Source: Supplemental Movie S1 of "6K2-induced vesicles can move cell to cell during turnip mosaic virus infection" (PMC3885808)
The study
The authors express fluorescent fusion proteins in leaves of Nicotiana benthamiana by agroinfiltration, infect the plants with turnip mosaic virus (TuMV), and use live confocal microscopy to study the membrane vesicles induced by the viral membrane protein 6K2 and their relation to the cell periphery and plasmodesmata.

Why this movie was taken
It is part of the first description of where 6K2 vesicles are found in infected cells. The cell is infected with TuMV producing 6K2:mCherry (red; 6K2-tagged structures) and also expresses PDLP1:GFP (green; Plasmodesmata Located Protein 1). Bright field (grey) shows cell borders and cytoplasmic strands. Single merged panel, 40x objective, one image about every 4 s; the printed clock runs from 00:00:00 to 00:05:31 (read as h:min:s). Scale bar 10 µm. No photoactivation or drug is mentioned for this movie.

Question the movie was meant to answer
Where are the 6K2-tagged and PDLP1-tagged structures in an infected cell, and how does each behave over time relative to the structures seen in bright field?

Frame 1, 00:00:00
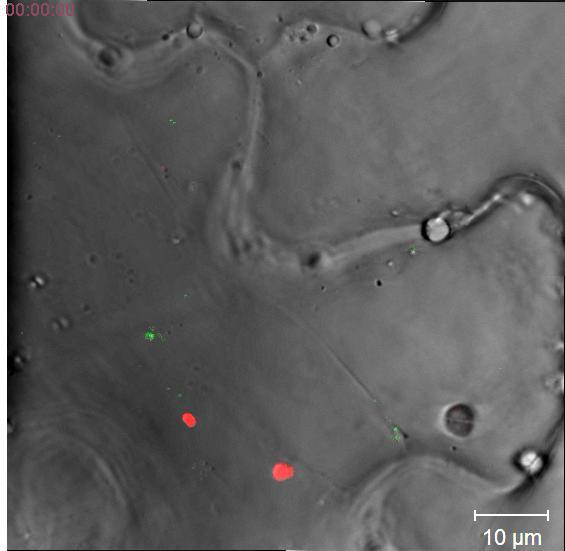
The system is a lobed leaf epidermal cell in which TuMV is rebuilding the host's membranes. A large vacuole normally presses the cytoplasm into a thin layer under the wall, with fine strands crossing between regions; in plant cells, myosins pulling organelles along actin drive streaming through both. The viral protein 6K2 is known from other work to induce vesicles from the ER that carry viral RNA and replication proteins. PDLP1 is a membrane protein that reaches plasmodesmata, the channels through the wall to neighbouring cells, via the secretory pathway. Together they ask whether 6K2 structures travel, stay put or meet the channels the virus must cross.

At this moment 6K2 is concentrated in two compact bodies, about 2 and 3 µm across, lying away from the clearly focused walls. At that size they are probably clusters of vesicles rather than single ones. PDLP1 is in sparse, weak puncta: one close to a wall, one near the end of a thin straight strand, and the brightest well inside the cell outline. That last one could mark plasmodesmata in a wall seen face-on, or protein still in transit. The two markers do not overlap here, and one frame cannot show which structures are mobile.

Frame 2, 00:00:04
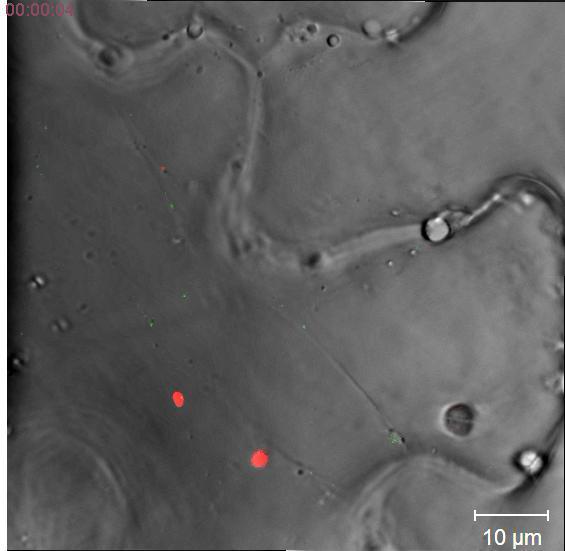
The cell is carrying both 6K2 bodies through its cytoplasm, which settles part of the question left open by the first frame. Each has moved about 3 to 4 µm in 4 s, or 0.8 to 0.9 µm/s as a net displacement, while the walls stayed in place, so this is not drift of the specimen. Their headings differ, and the larger body moves roughly in line with a faint strand beside it, which suggests separate tracks. Small granules also shift, so streaming is active. In earlier work TuMV vesicles moved along actin and depended on myosin; here the bodies could be pulled directly or swept along by the flow. Both stay compact, as a coherent cluster would. A tiny 6K2 speck elsewhere keeps its place.

PDLP1 is mixed: the signal at the strand's end persists almost in place, favouring an anchored site, whereas the brightest inner patch has dimmed or left, favouring cargo in transit. The signal is too weak to track individual spots.

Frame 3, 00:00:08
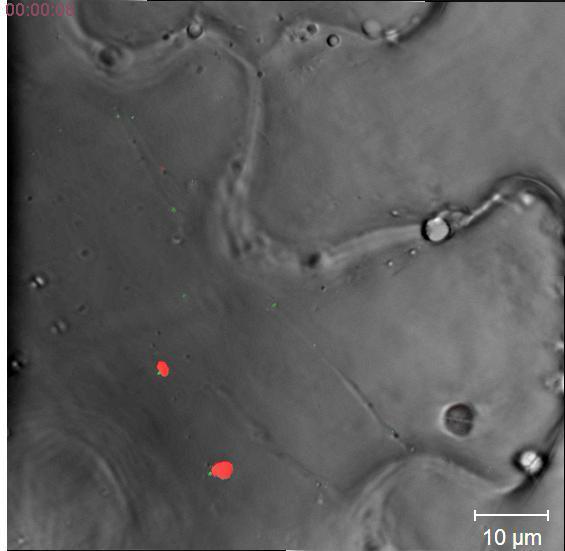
The infected cell keeps both 6K2 bodies moving, and faster: they cover about 4.6 and 5.1 µm in 4 s, or 1.1 to 1.2 µm/s, on different headings. The larger one now heads away from the strand beside it, so that strand is probably not its track. It also looks broader, through deformation or movement during the scan. The tiny 6K2 speck still holds its place, so mobility differs among 6K2 structures.

PDLP1 at the strand's end has vanished, which weakens my earlier reading of an anchored site; it may have been cargo or left the focal plane. The strand itself thickens locally, as if cytoplasm is passing along it, and a PDLP1 spot appears beyond its other end. Two other PDLP1 spots barely move, as anchored sites would.

A PDLP1 speck now touches each 6K2 body. This could be a passing encounter between carriers, but one frame cannot exclude bleed-through or a channel offset.

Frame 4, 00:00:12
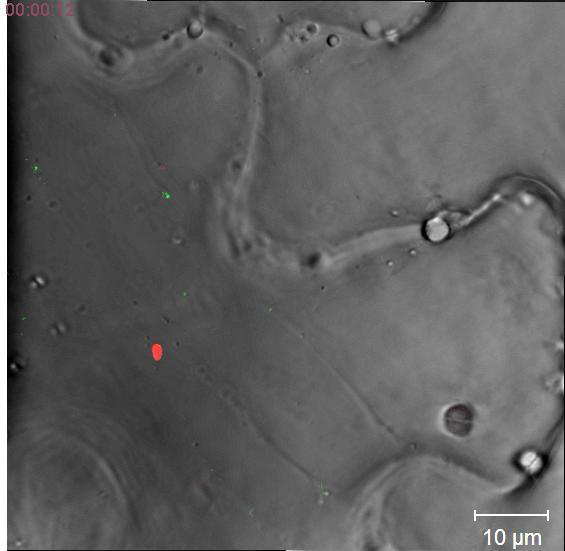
The smaller 6K2 body is still travelling but has slowed: it covers about 2.4 µm in 4 s (0.6 µm/s), half its previous rate, and is slightly elongated along its path. Such uneven speed would fit motor-driven runs with pauses, although variable streaming could produce it too. The larger body has disappeared. It most likely left the focal plane, since a faint blurred shape lies about 4 µm from its last position; rapid exit from view is also possible, and disassembly in 4 s is unlikely. The tiny 6K2 speck stays put but is fainter.

PDLP1 no longer touches the smaller body, although that body is still bright. This weakens bleed-through or a fixed channel offset as the explanation and favours a passing encounter. One PDLP1 spot is nearly fixed, while others appear or vanish, including new signal near the wall end of a strand that has become clearer. Granules have shifted along the strands, so the cytoplasm is still streaming.

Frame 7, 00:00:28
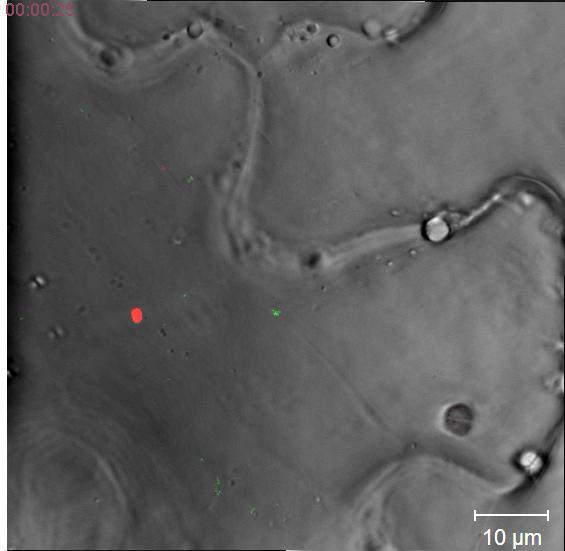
The infected cell is moving its remaining 6K2 body in an uneven, nearly one-way run. The body almost stalled, creeping under 1 µm in the first 4 s at about 0.2 µm/s, then gained speed and covered about 4 µm in the last step. It stayed compact throughout. Several granules nearby hold their places while others shift, so the cytoplasm is not flowing as one sheet. That fits intermittent motor pulling, though local streaming could still carry the body. The larger body has not returned, and the tiny 6K2 speck remains fixed.

A PDLP1 spot came within about 3 µm of the moving body and was gone as the body moved on, so there is no sign of lasting association. Two PDLP1 sites, one of them beside the inner end of the persisting strand, stay within about 1 µm, as anchored or docked protein would. Others come and go like cargo. The second strand has faded, through remodelling or leaving focus, and the PDLP1 at its wall end is no longer visible.

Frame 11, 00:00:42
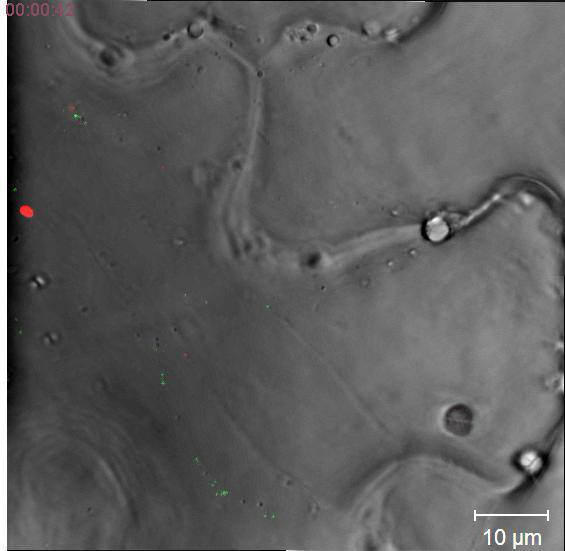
The infected cell moves its 6K2 body along what is probably a cytoplasmic strand, then slows it. With images about 4 s apart, the body covers roughly 7 and then 10 µm per step (about 1.7 to 2.3 µm/s), the fastest run so far, then only about 3 and 1 µm. It is faint during the fast phase and bright and compact again at the end, so it probably dipped out of focus. A thin strand lies along the fast segment, which favours movement on or with actin, though streaming could still carry it. A second, small 6K2 body comes into view at the end with PDLP1 about 1 µm away.

PDLP1 spots and small granules form a curved file deeper in the cell, with spots appearing to advance several micrometres per step, as streaming cargo would. Two PDLP1 spots near where the body slows are much steadier; the nearer stays 3 to 4 µm away, so there is no sign of docking. The earlier "anchored" reading now looks weaker: one of those two sites vanished and the other faded. The tiny fixed 6K2 speck remains.

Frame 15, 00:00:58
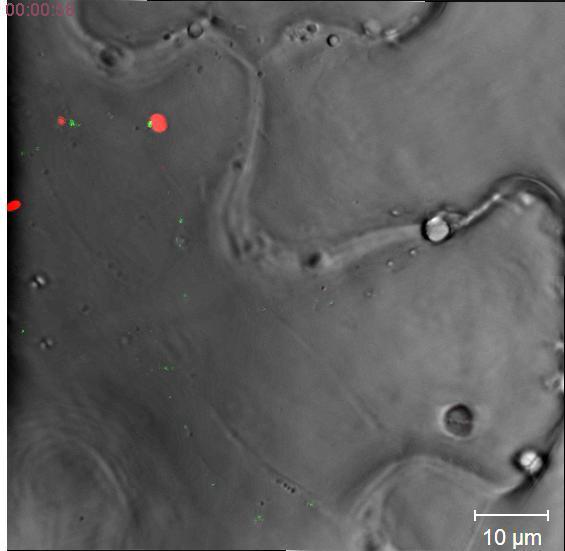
The infected cell now holds one 6K2 body nearly still while another sets off, so movement is controlled locally. The original body stays within about 0.5 µm for 12 s, turning in place as if tethered or in slack cytoplasm, then shifts 2 µm. A second body about 2.5 µm across rises into focus beside the wall and accelerates away from it, from about 0.3 to 0.8 to 1.1 µm/s, as expected if it joins an actin track or a faster stream. It could be the larger body lost earlier. A third, smaller one creeps and slows.

PDLP1 rides on the flank of the accelerating body for about 9 µm. The equally bright stalled body lacks it, which argues against bleed-through, so "passing encounter" no longer covers every contact. They may be attached, or share a moving membrane cluster; this is not plasmodesmal docking.

Of the two steadier PDLP1 spots, one leaves, while the other holds within 0.5 µm, now the best candidate for an anchored site.

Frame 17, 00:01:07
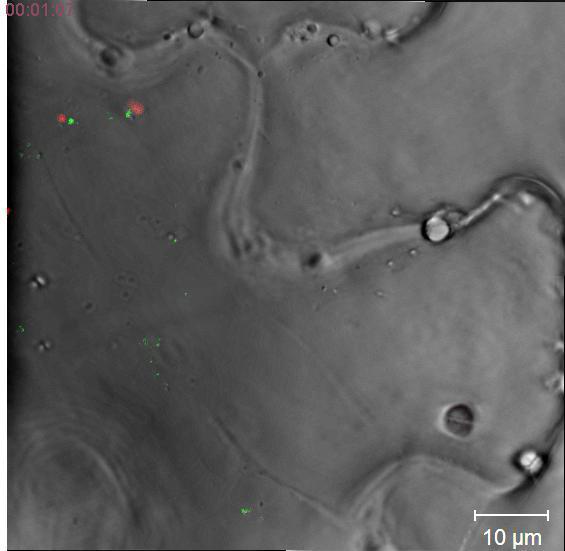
The infected cell brakes its large 6K2 body while keeping PDLP1 beside it. The body covers about 3 µm in the first 4 to 5 s, then only about 0.5 µm, so its drive falls from roughly 0.8 to 0.1 µm/s. Granules still shift along a strand elsewhere, so the braking is local: motor release, tethering or slack cytoplasm could each cause it. Its 6K2 signal turns weak and mottled while PDLP1 stays bright, which fits the body partly leaving focus.

A smaller 6K2 body stays within about 0.5 µm, with PDLP1 about 1.3 µm away throughout. PDLP1 lies on opposite sides of the two bodies, so a fixed channel offset cannot explain both pairings. The markers abut rather than merge, probably as neighbouring compartments; PDLP1 may be in Golgi or other secretory carriers. Neither pair sits at a focused wall, so plasmodesmal docking remains unshown.

The elongated body slides out of the field, and the tiny fixed speck is no longer visible.

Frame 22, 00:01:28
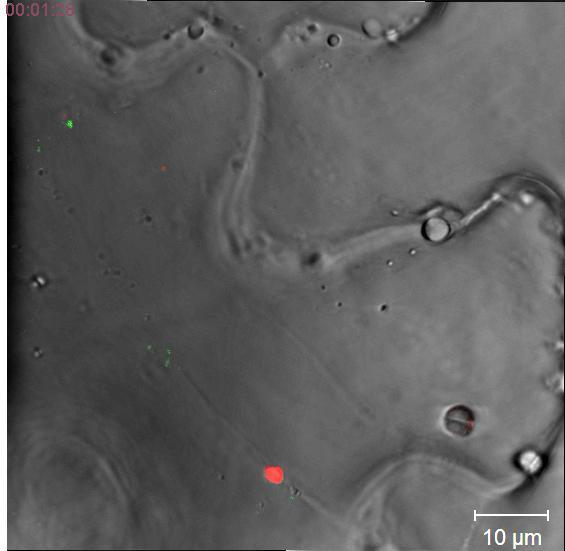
The infected cell holds two 6K2 bodies parked for about 12 s while it keeps material moving on a strand elsewhere. Both bodies, each with PDLP1 at its side, stay within roughly 1 µm, so these contacts outlast the passing encounters seen earlier. The larger then fades together with its PDLP1, as a pair leaving focus would. The smaller becomes barely visible, but its PDLP1 partner remains bright and within about 0.5 µm. That partner could be anchored, perhaps at plasmodesmata in a wall seen face-on, or be a stationary secretory compartment.

A PDLP1 streak lies along the strand near its wall end, stretched as moving cargo would be, then disappears. Late in the interval a blurred round body rises at the strand's wall end, and 4 s later a bright, compact 6K2 body about 2.5 µm across lies on the strand about 7 µm farther inward. The two are probably the same body coming into focus while moving away from the wall at about 1.7 µm/s. It is unlikely to be the parked one, which would have needed about 13 µm/s. Strands are therefore a probable route for 6K2. A PDLP1 speck lies about 4 µm away, without contact.

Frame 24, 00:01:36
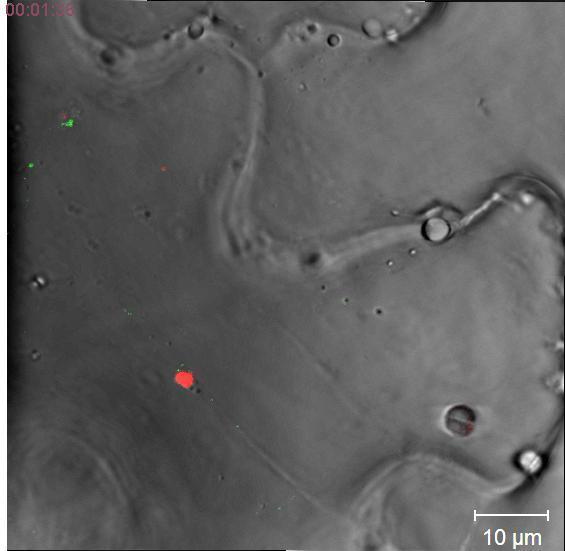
The infected cell sends the 6K2 body along the strand, away from the wall and into the cell interior. This confirms the inward direction suggested in the last note and makes the strand a transport route rather than a chance neighbour. The body covers about 8 and then 9.5 µm per 4 s (1.9 to 2.2 µm/s), with no pause and no spreading or splitting, close to the fastest run seen earlier. That speed is within reach of the plant myosins that move along actin in such strands. Small granules lie close ahead of and behind the body in each image, so they probably travel as a convoy. That fits streaming carrying the cluster at least as well as motors attached to it.

PDLP1 specks appear at the body's rim and then just ahead of it, too faint to show attachment. PDLP1 at the strand's inner end is gone when the body arrives close by, so there is no docking there. The bright parked PDLP1 site beside weak 6K2 stays put, so arrest and fast transport coexist in the field.

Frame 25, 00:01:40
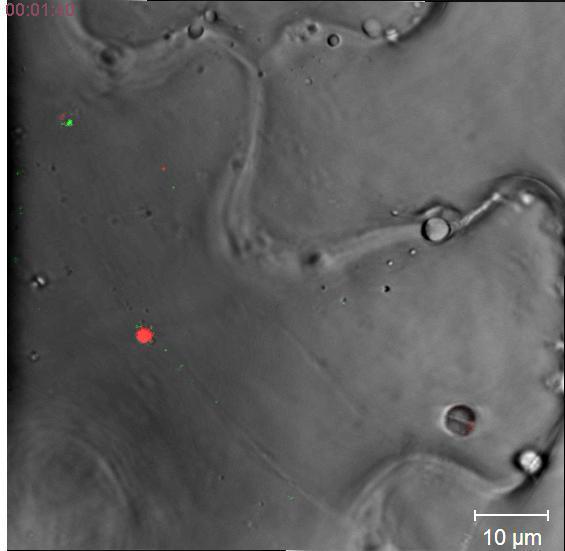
The infected cell continues to carry the large 6K2 body away from the wall, covering about 8 µm in 4 s (2.0 µm/s). That makes three consecutive fast steps with almost no change in heading, and the body now lies on the inward extension of the visible strand. It remains compact and rounded. Small granules stay a few micrometres ahead of it, which strengthens the convoy reading: streaming or a shared actin track is probably moving the whole group.

Faint PDLP1 again sits at the body's leading rim, so it may be travelling with it. A signal offset caused by fast motion between channels could mimic this. Other PDLP1 specks trail behind; two lie where specks were before, so they could be fixed sites being passed or new followers in the stream. PDLP1 that lay ahead is no longer visible, giving no sign of docking.

The parked PDLP1 site beside weak 6K2 and a tiny 6K2 speck both stay within about 0.2 µm, so some structures remain held while streaming continues.

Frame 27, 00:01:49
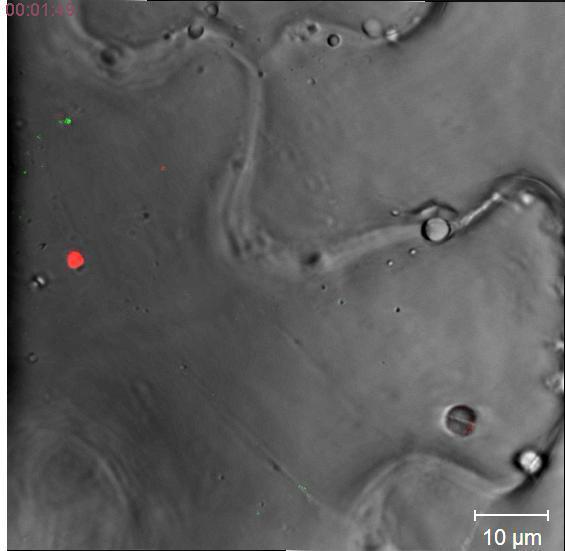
The infected cell keeps driving the 6K2 body inward on almost the same heading, but the run is losing speed. The body covers about 8.4 and then 5.7 µm per roughly 4 s (1.9, then 1.3 µm/s), now well beyond the visible end of the strand. It may be leaving a fast cytoplasmic stream for a slacker cortical one, or its motors may be working less steadily. It stays compact, with a small dark granule close to its trailing flank in each image.

The convoy reading needs correcting: at least one granule that lay ahead stays in place while the body passes it. The cytoplasm is therefore not sweeping everything along, which makes selective pulling on actin more plausible. PDLP1 at the body's rim is also gone, so there is no sign of lasting co-transport.

PDLP1 reappears as an elongated signal on the strand near its wall end, probably other cargo. The parked PDLP1 site and the tiny 6K2 speck hold still, though the parked site's 6K2 partner fades.

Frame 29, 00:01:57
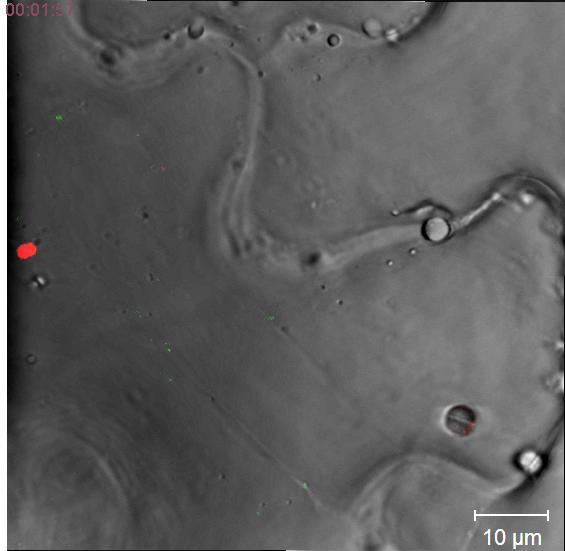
The infected cell is letting its large 6K2 body slow further and turn. The body covers about 4 and then 2.8 µm per roughly 4 s (1.0, then 0.7 µm/s), less than half its speed on the strand, and its heading swings by about 40° over the two steps. It stays compact and lengthens slightly along its path. It may have reached weaker flow or less aligned actin, or lost motor engagement. A granule stays at its flank while another a few micrometres away does not move, so local pulling remains plausible.

The strand is still active. New PDLP1 specks appear along its inner part and a granule probably advances inward, so PDLP1 carriers likely use the same route as 6K2. PDLP1 near the wall end persists within about 1 µm, either held there or replenished.

The "parked" PDLP1 site shifts about 1 µm and dims as its 6K2 partner disappears. This weakens my suggestion of plasmodesmata and favours a tethered secretory compartment. The tiny 6K2 speck remains fixed, though fainter.

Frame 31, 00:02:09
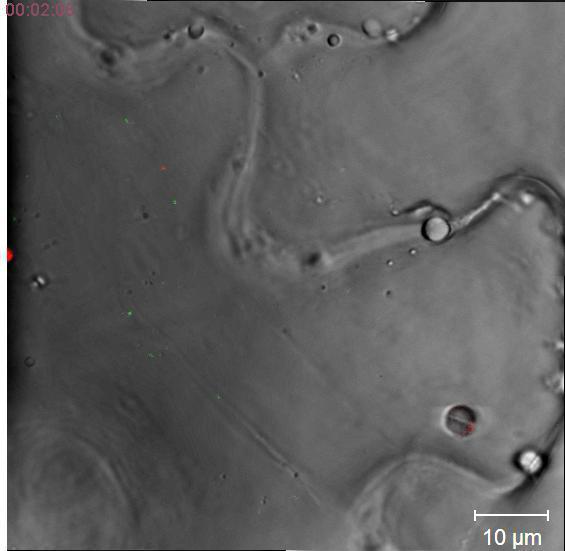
The infected cell nearly stalls the large 6K2 body, then moves it out of the imaged field, while its strand goes on carrying PDLP1 material. The body creeps less than 1 µm in the first step, then at least 2 µm more on roughly the same heading before the field edge cuts it off. It is still compact when cut off, so loss of view here is exit, not breakdown.

At the strand's inner end, PDLP1 brightens into a cluster of three or four puncta within about 3 µm, with no 6K2. The cluster is then gone, leaving a bright spot about 8 µm farther inward on the strand's line and a weaker one about 2 µm away. Carriers probably bunched and dispersed, although focus changes could contribute. PDLP1 near the wall end has gone while a granule sits there, so passing cargo now fits better than a held site.

The tiny 6K2 speck stays fixed and brightens again, so its earlier fading was not loss. The nearest PDLP1 remains about 5 µm away.

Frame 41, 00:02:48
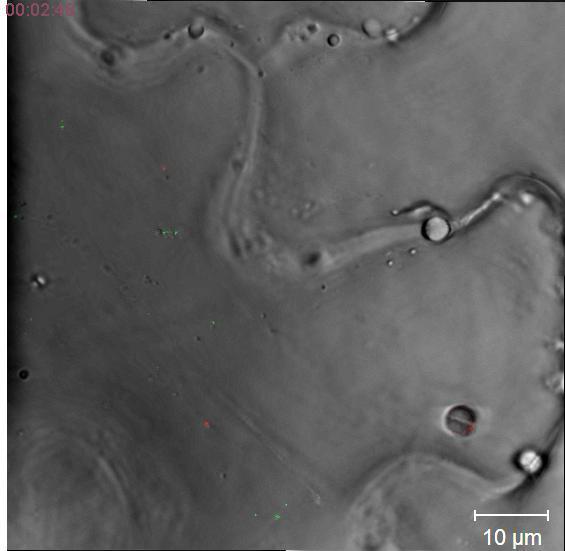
The infected cell keeps using the strand for inward PDLP1 traffic while a small 6K2 body parks near its wall end, then leaves. Several PDLP1 specks first line the strand, but they are too alike for their direction to be read. Brighter PDLP1 then gathers into a compact spot that advances about 6 µm in 4 s (1.4 µm/s) with small granules beside it. This strengthens the reading of a motile secretory carrier, possibly Golgi, rather than plasmodesmal protein.

The roughly 1 µm 6K2 body shifts only about 1 µm over about 13 s, briefly beside PDLP1 and granules. It then dims, and what is probably the same body reappears about 14 µm inward, parallel to the strand but a few micrometres off it, without PDLP1. A tether release or capture by a neighbouring actin track could explain this. PDLP1 specks now lie near the vacated site, so the two markers use the same region without staying paired.

Off the strand, a PDLP1 spot holds within about 0.7 µm for about 25 s, close to where the large parked 6K2 body had its PDLP1 partner. Carriers may pause repeatedly at one place there. The tiny 6K2 speck remains fixed but faint.

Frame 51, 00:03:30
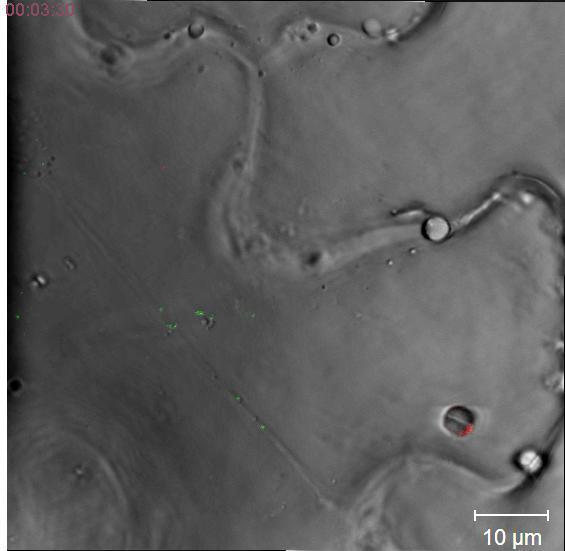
The infected cell now shows its transport strand as one nearly straight track about 60 µm long, and both markers use it. The inner part was barely visible before, so the strand either rose into focus or gained cytoplasm. A bright, compact 6K2 body appears on its line with PDLP1 about 3 µm behind. Four seconds later it lies about 8 µm farther inward (2.0 µm/s) with PDLP1 now less than 1 µm behind it. It is then lost apart from faint glimpses, and 17 s after the first sighting a 6K2 body lies about 33 µm along, near the strand's far end. If it is the same body, it averaged about 2 µm/s, so the run probably did not pause. Whether PDLP1 stayed with it is not visible.

PDLP1 first forms a file along the strand and later sits as two spots directly on it, as carriers would. Off the strand, a PDLP1 cluster creeps beside a granule: dimmer at times, the pair shifts about 10 µm in roughly 38 s (0.3 µm/s), far slower than strand traffic. The PDLP1 is probably secretory membrane moving with another organelle. A separate PDLP1 spot near their path holds within about 0.5 µm. The tiny 6K2 speck is now barely above background.

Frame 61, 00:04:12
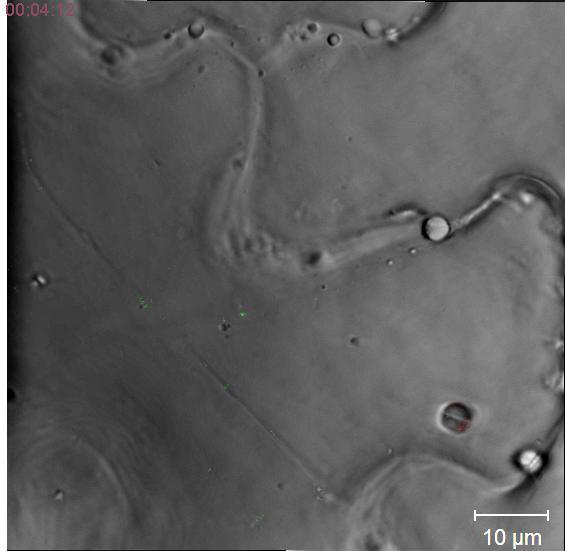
The infected cell sends several 6K2 bodies inward in close succession, all on or beside the same strand, so this is a repeatedly used route. The first is small and runs to the strand's far end, about 37 µm in 17 s (2.2 µm/s). PDLP1 lies less than 1 µm from it at the start, just behind it 4 s later and again on arrival. In between, the body is only faintly seen or out of view, so unbroken pairing is unproven, but travelling together is now likelier than repeated chance contact.

Another body enters nearer the wall at about 2.2 µm/s and slows to 1.2 to 1.6 µm/s. A second, which had rested off the strand for about 4 s, moves inward 4 to 5 µm to its side, at first slower and then nearly in parallel at about 1.2 µm/s. Neighbouring actin tracks or one broader stream could explain this. Neither has PDLP1 attached, which argues against bleed-through in the first pair. A bright PDLP1 cluster follows about 12 µm behind, then gives way to several dimmer spots, probably carriers dispersing or leaving focus.

Both bodies are finally out of view. Meanwhile, a PDLP1 spot off the strand holds within about 0.7 µm for over 30 s without 6K2 docking. It may mark plasmodesmata face-on or a tethered secretory compartment.

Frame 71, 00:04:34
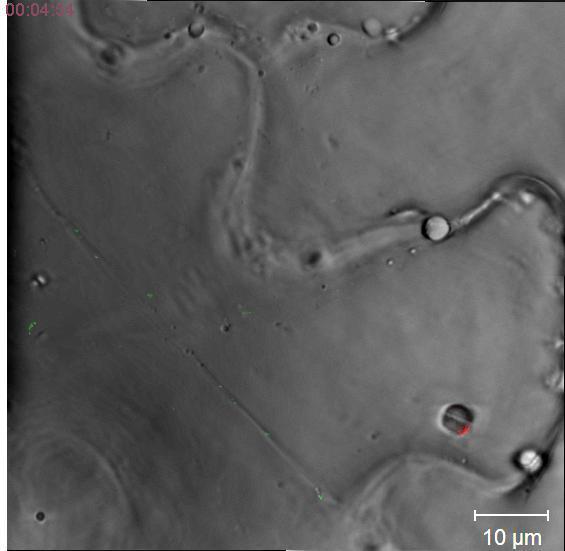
The infected cell runs 6K2 bodies along the strand at different speeds from one another and from PDLP1, over roughly 40 s by the printed clock. First, a small 6K2 body appears near the strand's far end with PDLP1 1 µm behind it; PDLP1 on the same stretch had been advancing at 0.8 to 1.3 µm/s, so the two may have travelled together. Then a larger body covers about 26 µm inward in about 13 s (2.1 µm/s) without pausing or spreading, and is later out of view. Another small one, 18 µm ahead of it at the last joint sighting, moves only about 2 µm in 4 s before it is lost near the field edge, probably by exit.

The large body overtakes PDLP1: a spot about 6 µm ahead of it lies about 5 µm behind it 4 s later, having itself shifted only about 1 µm. It carries no PDLP1. Stable co-transport is therefore not general, although smaller bodies can have PDLP1 beside them. Different motor engagement could explain this, since uniform streaming would carry both alike.

Off the strand, the held PDLP1 spot stays within about 1 µm beside a stationary granule until it fades, still without 6K2 docking. Whether it is plasmodesmal remains open.

